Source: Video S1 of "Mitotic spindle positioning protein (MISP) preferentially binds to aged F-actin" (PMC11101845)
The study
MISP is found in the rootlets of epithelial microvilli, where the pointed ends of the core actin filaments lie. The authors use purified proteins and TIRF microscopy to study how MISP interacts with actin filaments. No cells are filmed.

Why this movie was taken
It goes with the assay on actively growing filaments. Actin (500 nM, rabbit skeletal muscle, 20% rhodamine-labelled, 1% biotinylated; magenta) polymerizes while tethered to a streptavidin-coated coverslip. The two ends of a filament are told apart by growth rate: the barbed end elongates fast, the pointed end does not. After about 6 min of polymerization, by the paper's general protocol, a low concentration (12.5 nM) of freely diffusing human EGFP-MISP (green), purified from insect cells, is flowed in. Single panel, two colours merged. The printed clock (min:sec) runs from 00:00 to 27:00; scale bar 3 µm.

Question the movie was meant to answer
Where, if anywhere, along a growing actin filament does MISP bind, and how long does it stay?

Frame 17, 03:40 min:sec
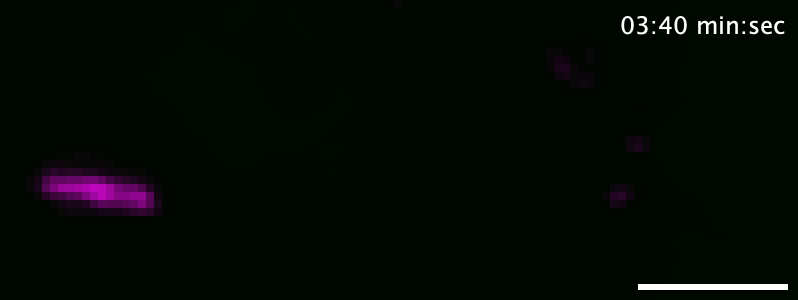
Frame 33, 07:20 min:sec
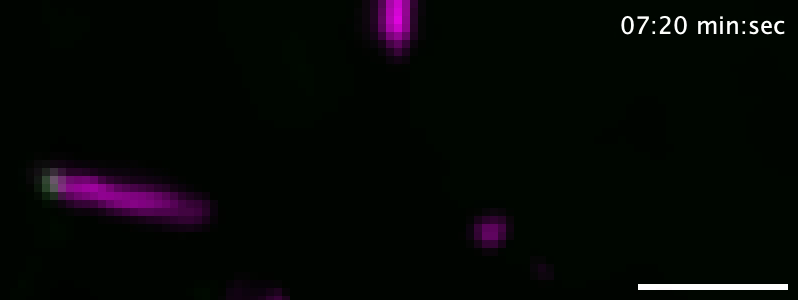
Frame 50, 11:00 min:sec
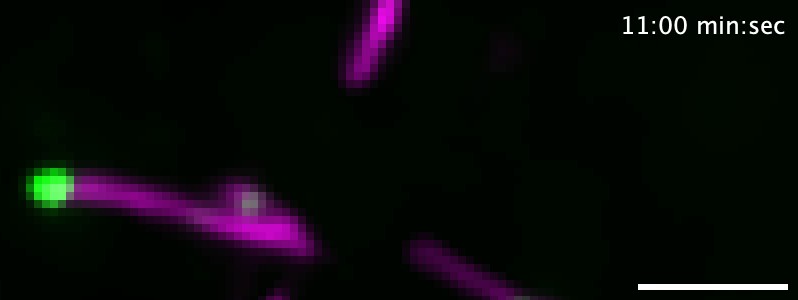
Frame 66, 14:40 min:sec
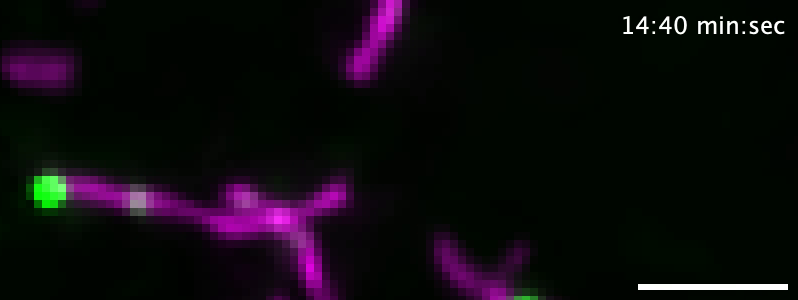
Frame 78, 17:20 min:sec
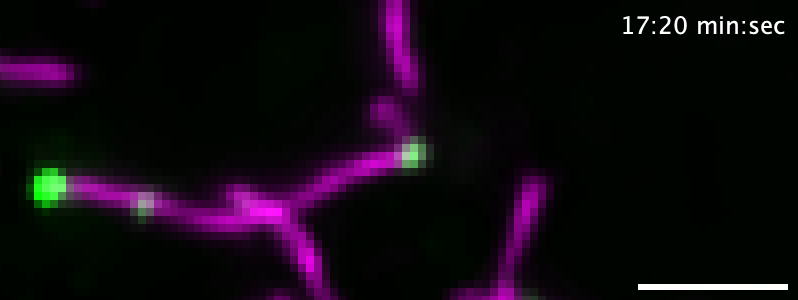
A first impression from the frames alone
MISP loads the pointed end in one abrupt jump after a weak phase. Frames: weak MISP sits at the end from 07:00 to 08:40, and the spot is intense and display-saturated by 09:00–09:20. Established knowledge: independent binding to a few equivalent sites at a constant low concentration would usually give smaller, separate steps. Inference: a preformed oligomer landed, or MISP already at the end recruited more very quickly. The later spot is much larger in signal than most side spots, so one end may hold more MISP than a simple one-molecule cap.

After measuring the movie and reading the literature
MISP load at one filament end jumps sevenfold
At the old end of one growing actin filament, a faint spot of the bundling protein MISP became at least about seven times brighter within one 20-second interval and stayed bright, most simply because a ready-made clump landed there, though the clump itself was not tested.

MISP bundles actin in microvillar rootlets, and this movie shows it binding near the pointed end of a growing filament. The question is how the load arrived: molecule by molecule, or as a clump.

The jump is real, but it is one event on one filament. After repeated video frames are removed there is one image per 20 s. MISP appears at the pointed end at 07:00 and stays faint for six images without growth (735 falling to 520). At 09:00 it reads 3932 with nine clipped pixels, at least 6.8 times the weak mean; a fit allowing for clipping suggests about ninefold. A second MISP spot on the filament (473 before, 593 after) and the actin signal (165, 165) do not change, so exposure, contrast and whole-field focus are excluded. The end stays bright to 27:00.

The cause is untested: it would need single-EGFP calibration, fast unsaturated imaging and sizing of MISP in solution. The best-supported reading is landing of a preformed particle, about 70%. Of six fresh MISP sites followed for at least four images, five show near-final brightness for that phase in the first image, with loads from 283 to 1655. In Fig. 1A, sampled faster, a faint resident line suddenly becomes wider and brighter and later suddenly returns, as if a unit came and left. Video S2 has an equally bright spot before any actin binds, though antibody clustering may explain it. Methods describe no size separation for MISP.

Several measurements point the other way. The PE signal rose again at 09:40. One of the six sites built up over three images and later rose 516, 835, 1192 before dropping. The 17:00 particle is too close to a moving filament tip to be called off actin. Only one of six sites went weak then bright. Recruitment by resident MISP therefore keeps about 15%. Flicker in Video S2 shows height changes can matter, but here actin did not brighten and the signal never returned to weak.

The first reader was right about the jump and its candidate causes; 'more than a one-molecule cap' is plausible but uncalibrated.

The paper's montage skips the jump; Fig. 2C probably plots its onset without comment. The nearest opened precedent is lamellipodin oligomers binding filaments as particles, with CAP hexamers at pointed ends next. So this is a modest new case of a known kind. Its use is as a caution: if some long-lived puncta are multimers, avidity could lengthen dwell times (inference). Plotting dwell against initial brightness in the raw files would test that.

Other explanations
1. Recruitment by MISP already at the end (cooperative): about 15%. For: weak MISP was there first; two rises at the 07:40 site took several images; a possible second rise at 09:40. Against: flat or falling for 100 s, then most of the gain in one interval; the 12:20 side site stayed 955-1295 through 15:00. Not excluded at 20 s sampling.

2. Independent single bindings at many sites: about 4%. The paper's rate (0.015-0.017 per s at 50 nM, Fig. S1E-F) does not alone exclude several bindings in 20 s over the roughly 90 subunits under one diffraction spot (inference); the flat phase and nearly green-free shaft argue against it.

3. Height change in the TIRF field: about 5%. For: spots in Video S2 flicker strongly (second spot 0 to about 2400; main spot 1734 to 5803). Against: actin at the end does not brighten (maximum 199 to 182) and green never returns to weak in 54 later images.

4. Particle stuck to glass beside the end: about 5%. Within the resolution; not testable here.

5. Display, exposure or whole-field focus change: under 1%, excluded by the neighbouring spot.

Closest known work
NEAREST, opened (passages): PMC4543927. Gel-filtered His10-GFP-Lpd oligomers bind and diffuse on single actin filaments as particles and bind better than monomer. Same: multimers of an actin-binding protein bind as units. Differs: Lpd, filament sides, defined oligomers.
PMC6876572 (passages opened): CAP/Srv2 hexamers arrive whole at cofilin-coated pointed ends, with spot intensity matched to bleaching controls; dwell 2.2 s. Same: oligomer at a pointed end. Differs: short stay, depolymerizer, calibrated.
PMC11101845 (source, opened): same event, binding position and dwell; not load size.
PMC11130202 (passages opened): Spa2 condensation and ADP-actin crosslinking; no pointed-end landing in passages read.
PMC5910412 (opened by keyword): no MISP oligomer data with those words.
PMC11506546, PMC7500696: search results only. Kumeta 2014 (MISP bundling) was cited in a check, not returned by search, not read.
LEFT AS NEW: only that a MISP-occupied pointed end gained most of its signal in one interval (n = 1), possibly a preparation effect.

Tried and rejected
Display or exposure change: rejected. First control window in a check (columns 16-23) missed the neighbour spot and held only background; redone in a check. Reading of the 17:00 particle as off actin, used in my first draft: withdrawn after mapping rhodamine around it. The 64 'arrivals' of a check include reappearances; replaced by linked tracks with a fresh-site test, which leaves 6 sites. Counting molecules from a brightness histogram: abandoned (flicker, merging). Bleaching steps of the bright spot: impossible, clipped. Fig. 1A and Fig. 2C were read by eye, not measured.

